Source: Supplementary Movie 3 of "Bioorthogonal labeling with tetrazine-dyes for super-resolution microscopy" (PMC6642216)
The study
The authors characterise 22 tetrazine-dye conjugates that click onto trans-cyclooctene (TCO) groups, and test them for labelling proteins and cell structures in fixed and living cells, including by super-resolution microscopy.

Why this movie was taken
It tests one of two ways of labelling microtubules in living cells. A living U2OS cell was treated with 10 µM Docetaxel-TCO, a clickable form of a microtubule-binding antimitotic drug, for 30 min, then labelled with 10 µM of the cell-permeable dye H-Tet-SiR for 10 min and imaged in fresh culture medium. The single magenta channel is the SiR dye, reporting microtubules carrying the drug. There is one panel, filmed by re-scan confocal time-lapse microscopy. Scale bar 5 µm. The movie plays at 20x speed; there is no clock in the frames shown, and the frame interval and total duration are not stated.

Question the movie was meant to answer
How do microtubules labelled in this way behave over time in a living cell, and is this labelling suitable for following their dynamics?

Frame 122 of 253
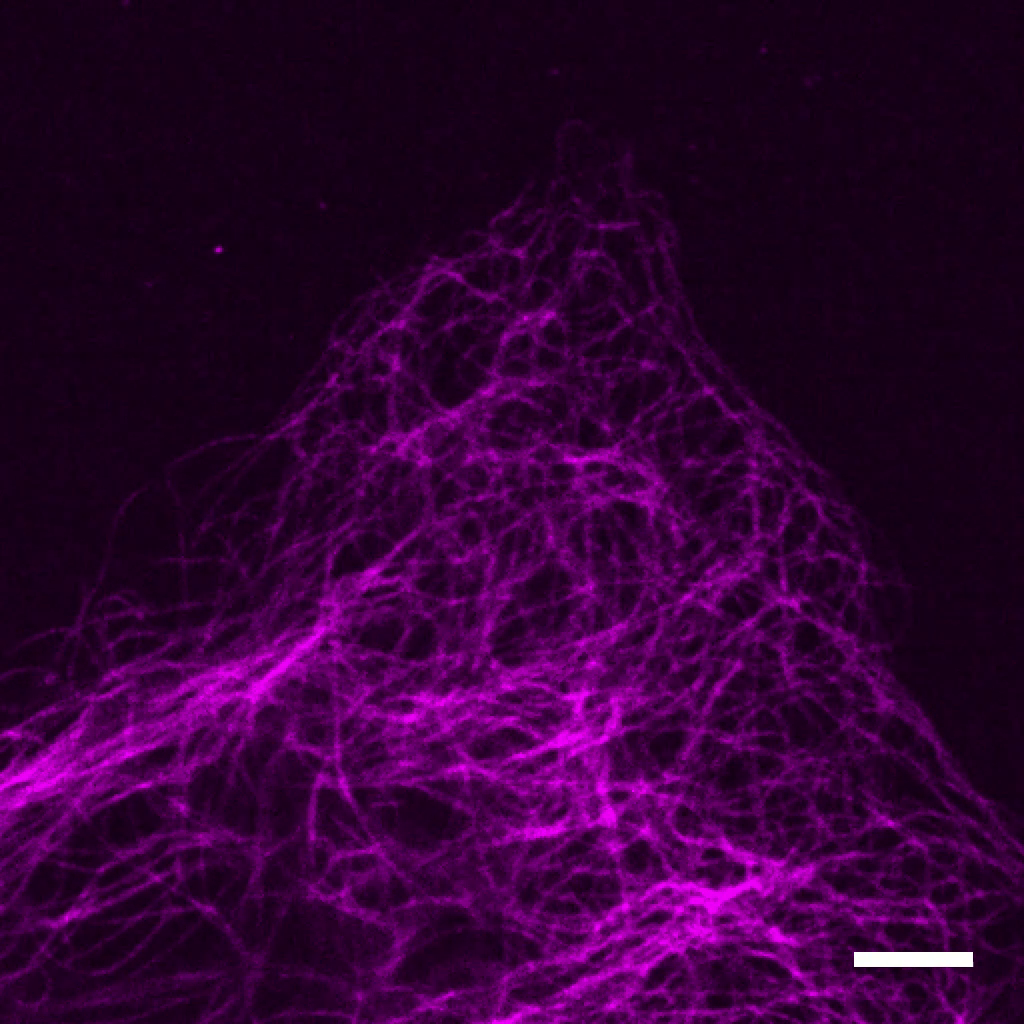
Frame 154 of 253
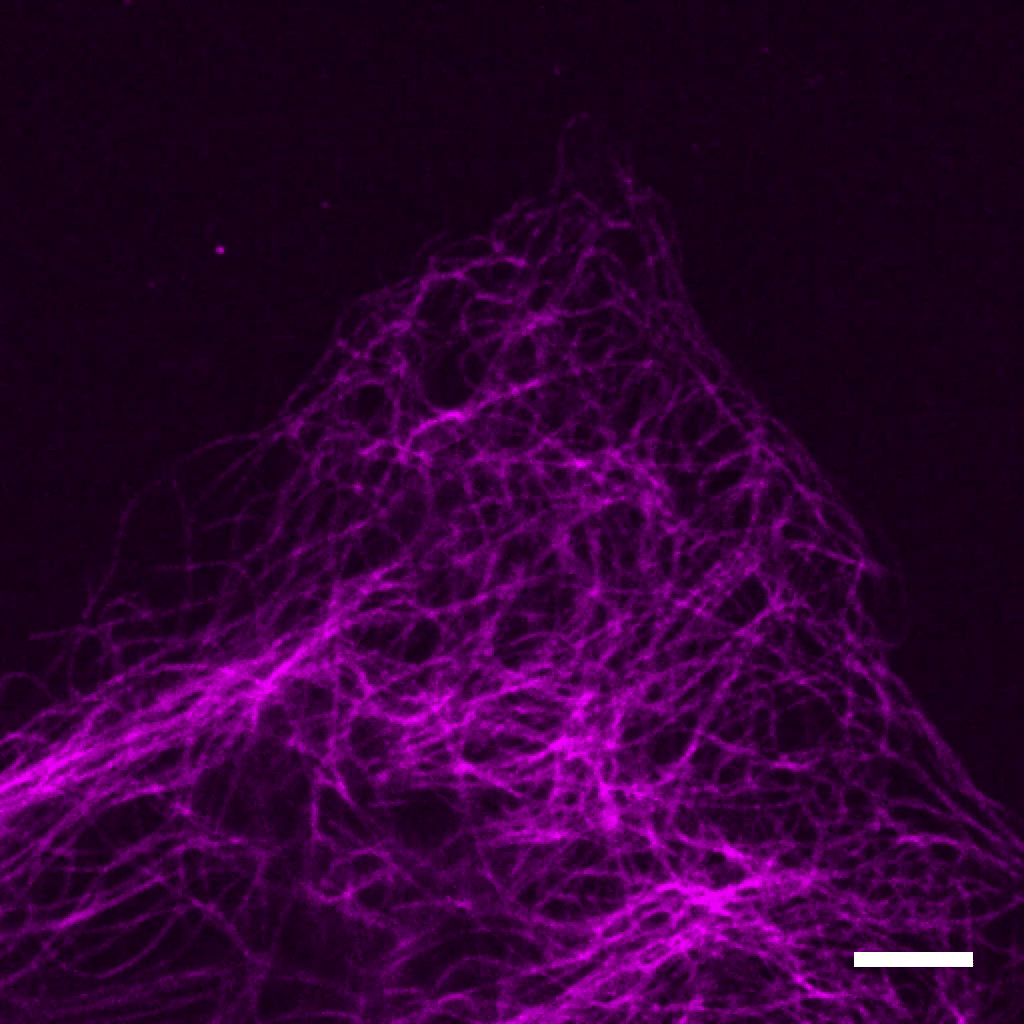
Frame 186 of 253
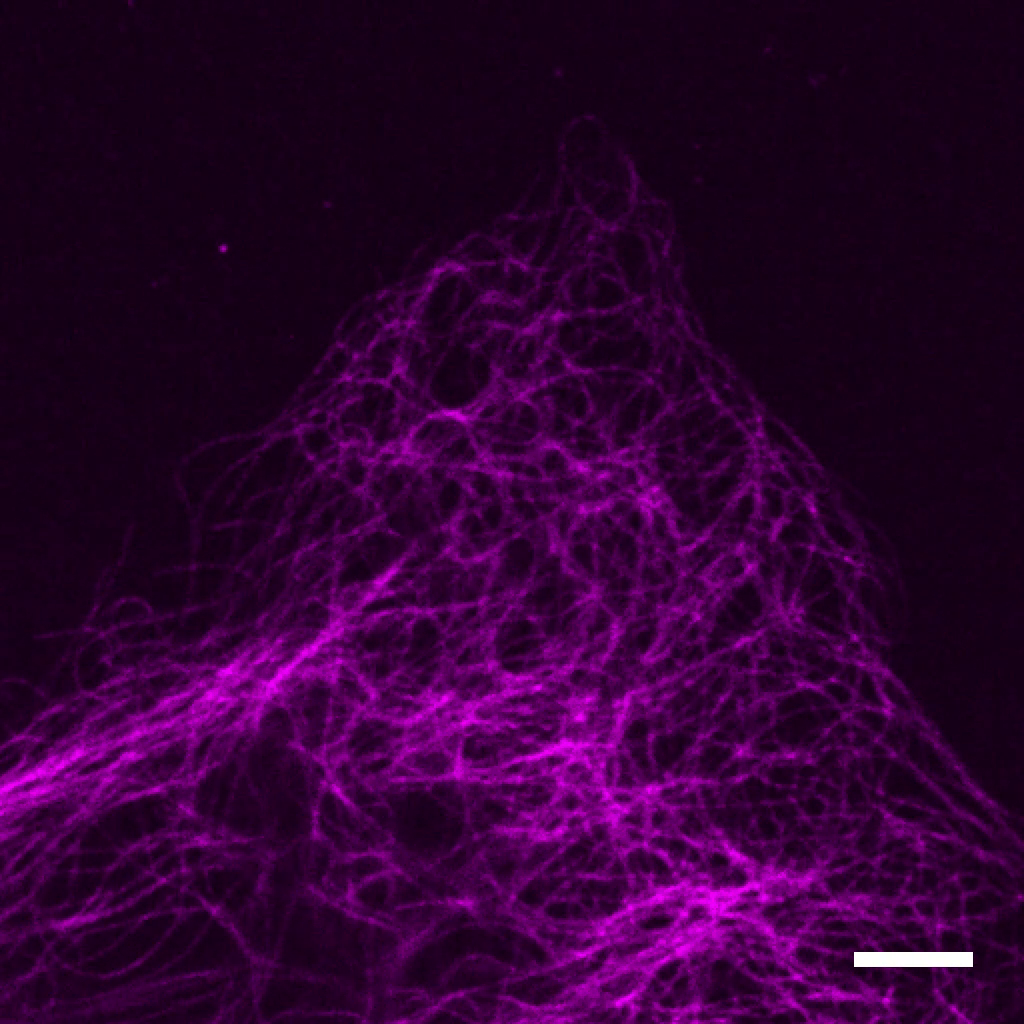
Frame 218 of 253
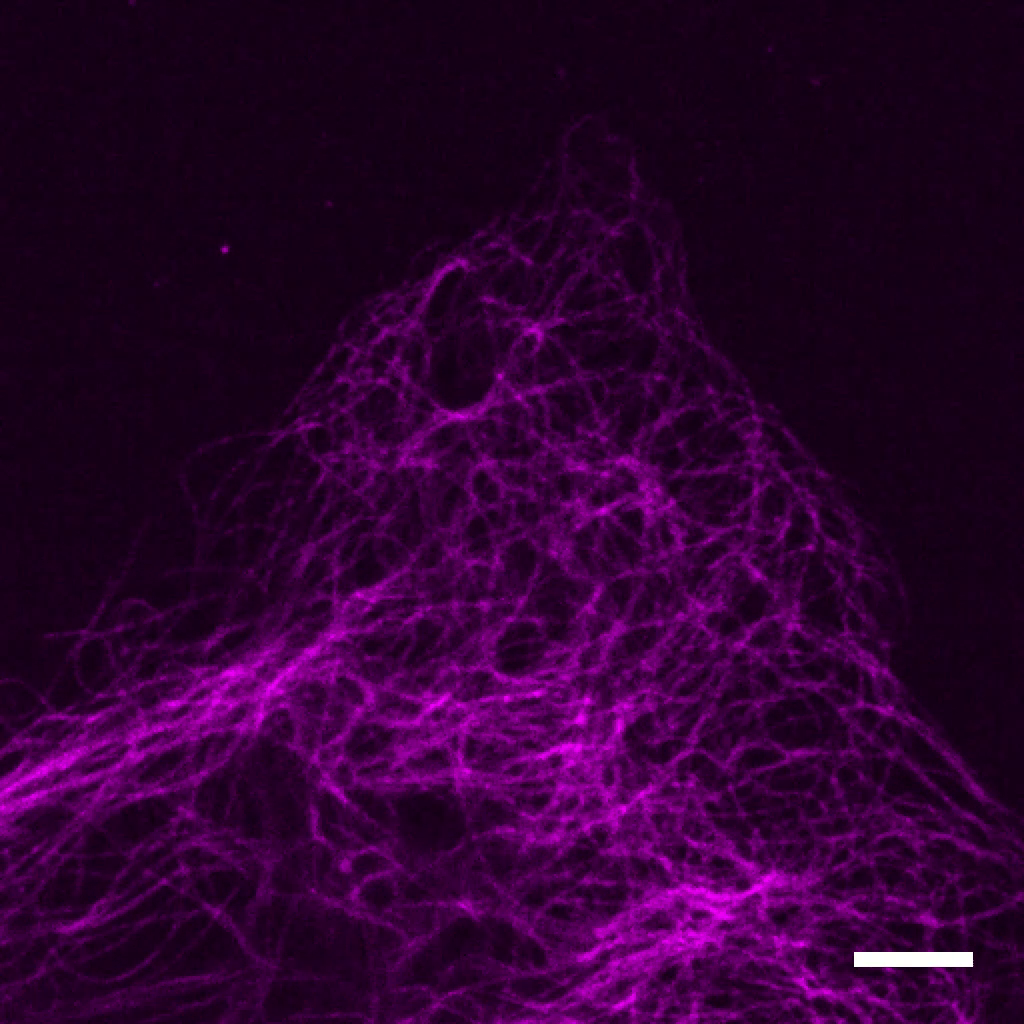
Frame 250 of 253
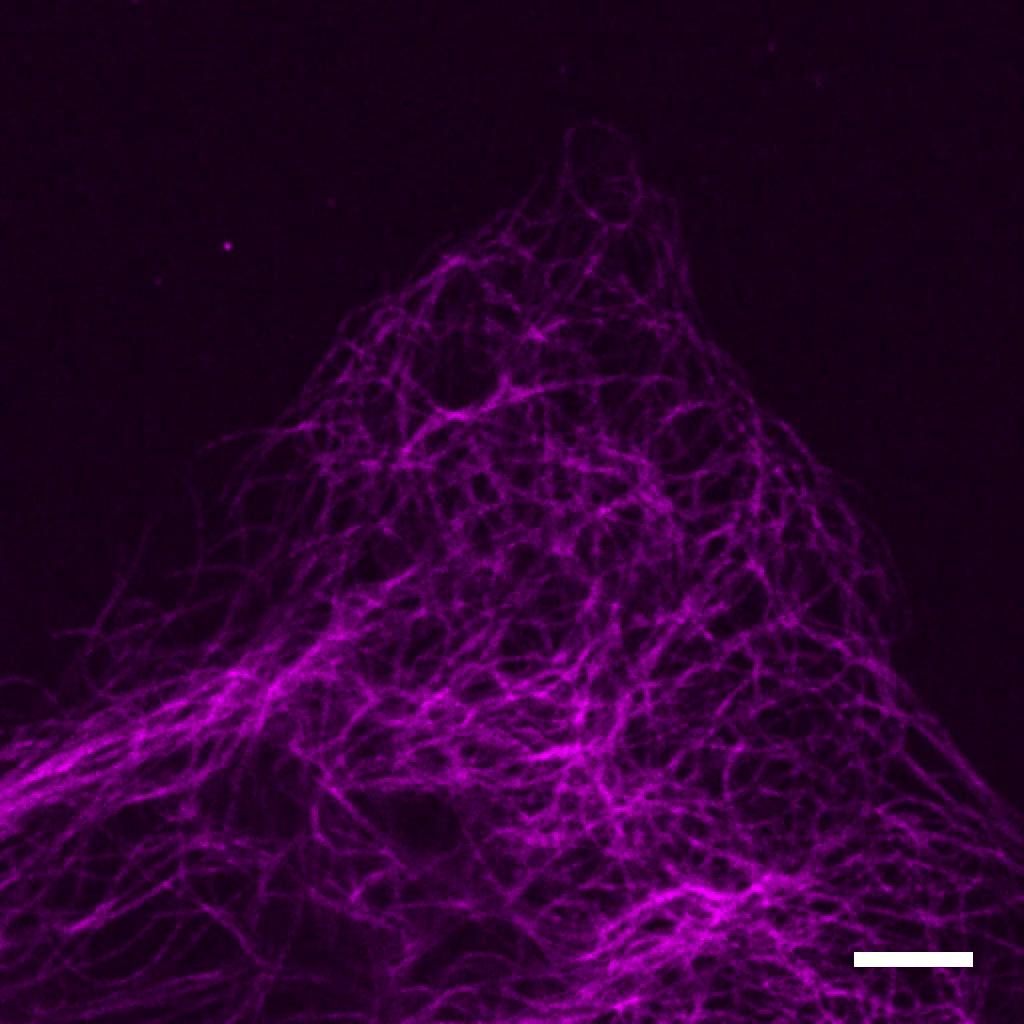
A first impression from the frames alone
A rounded microtubule-free space opens in the interior and then persists. Seen: early frames show this area crossed by curved strands and an oblique bundle. From about frames 94-123 it becomes clearer and darker. By about 186 it is a smooth-edged dark area roughly 3 µm wide, and it stays to the end while nearby filaments keep moving. A second dark patch under the flank bundle becomes plain from about 137-145. Inference: a growing unlabelled body, such as a vacuole, a large endosome or a nuclear lobe moving into the plane, may be displacing stabilised tubes. Local clearing by sliding is the alternative. The late onset could also mean a response to drug or light. The background does not mention such voids, and they would shape the apparent bundling around them.

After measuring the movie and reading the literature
A gap in the microtubule mesh darkens and enlarges
In one cell treated with a microtubule-stabilising drug, one small dark gap in the microtubule mesh roughly tripled in area and lost most of its remaining haze midway through the movie, but whether filaments simply moved away or an unseen body pushed in cannot be told.

What cannot be tested comes first. One space, in one cell, in one movie was followed, with one dye in one plane. The other two movies have different cells, another label and no docetaxel, so neither repetition nor drug dependence can be tested.

Microtubules in this cell are stabilised by a clickable taxane, and the authors report that they neither grow nor disassemble. Filaments can still bend and slide, so the mesh can rearrange.

The space is real but did not appear from nothing. In frame 1 it is a small lens crossed by strands, about 1 µm above its later position. Tracked forward and backward after drift correction, it is one continuous pocket. Its area goes from 2 to about 6 µm² by frame 149, and the haze in it falls by half, mainly between frames 77 and 149, then stays low. That supports the first reader's timing. My first analysis used a fixed region, into which the pocket moved, and wrongly placed the clearing earlier. Of 22 pockets tracked from the start, this is the only one to darken below 0.6; several tracks merge, so the count is approximate. It is roundest near frames 197-221 and less round at the end. The second patch is not a late event: its mean is flat and it is visible at frame 1, though two pockets there join.

The cause is unresolved. For simple rearrangement: a crossing strand is seen leaving, nearby filament signal fades, other pockets open and close, and the right and top walls do not advance. For a hidden body: four of eight wall sectors move outward, surrounding flow is weakly outward, and the space persists and stands out among early pockets. Against a growing body, outward flow is no greater late than early. I put rearrangement at about 50%, an unlabelled body at about 38%, and focus, drug or light response, and artefact for the rest.

The paper does not discuss it. Fig. 9d shows a similar dark hole in one of three still docetaxel cells, without comment or time course; Supplementary Fig. 12b shows only peripheral ends. The nearest papers opened describe taxane bundling round the nucleus and motor-driven bending of stabilised bundles in vitro. What is left as new is one filmed example, of modest interest. A z-stack with membrane, lipid and DNA dyes, plus untreated U2OS cells, would decide it.

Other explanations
1) Unlabelled body (vacuole, macropinosome, lipid droplet, nuclear lobe): about 38%, of which growing or moving in about 20%, static and being uncovered about 18%. For: the outward sectors, weak outward flow, persistence and darkness listed above. Against: outward flow is no larger after about frame 100 than before (0.113 against 0.131 µm) although darkening is mid-movie; right and top walls did not advance; roundness is lost by frame 245; similarly dark pockets occur elsewhere, though those could hold bodies too. Needed: DNA, membrane and lipid dyes, z-stack; cannot be run.

2) Global focus drift or bleaching: about 5%. Against: bleaching is normalised, regional sharpness does not fall generally, other pockets do not darken together. A local height change is not excluded and is part of the best explanation.

3) Specific response to drug or light: about 5%. For: the mid-movie timing. Against: only one pocket; no control to test it.

4) Codec or display artefact: about 2%. 16-row blockiness is mild (about 5.4 against 4.9 grey levels).

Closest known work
PMC12863304 (opened): 5 nM paclitaxel bundles interphase microtubules round the nucleus and deforms it over hours. Same: taxane, interphase reorganisation. Different: dose, drug, timescale, nucleus-centred; no pore opening in the passages read.

PMC9730755 (opened): Taxol-stabilised microtubule bundles bend, buckle, merge by sliding and disassemble under kinesin in vitro. Same: stable filaments rearranged without growth. Different: no cell, no void.

PMC12393485, PMC11786023, PMC9267113: titles and openings only, not opened; nuclear effects of taxane bundles, and vacuolation with another drug.

Left as new: only the single filmed event, a pore enlarging in a taxane-stabilised mesh in a living cell. Not found in the eight searches run, which match titles and abstracts only.

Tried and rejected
- My own first reading, that most clearing precedes frame 94, is withdrawn: it came from a fixed ROI into which the pocket moved. Tracking the pocket shows darkening at about frames 77-149.
- My use of the early pocket at (796,416) as another pocket that filled is withdrawn: it is this same space before it moved.
- First speck track failed, redone.
- Saturation, duplicates, codec and global focus: do not explain it.
- Optical flow: a synthetic expansion was recovered (0.210 of 0.232 µm), so the method works; the result is weakly outward and the void was chosen after the fact.
- Fixed-box comparison: three other boxes fell about as much ((605,806) 0.23, (603,729) 0.26, (563,351) 0.17, void 0.22); with tracking they fell less than or about as much (0.55, 0.35, 0.57, void 0.48).
- Movie 1 box census (1.9% of boxes below 0.25) was not inspected for its cause and is not used.
- Frame interval not established; no rates per second.

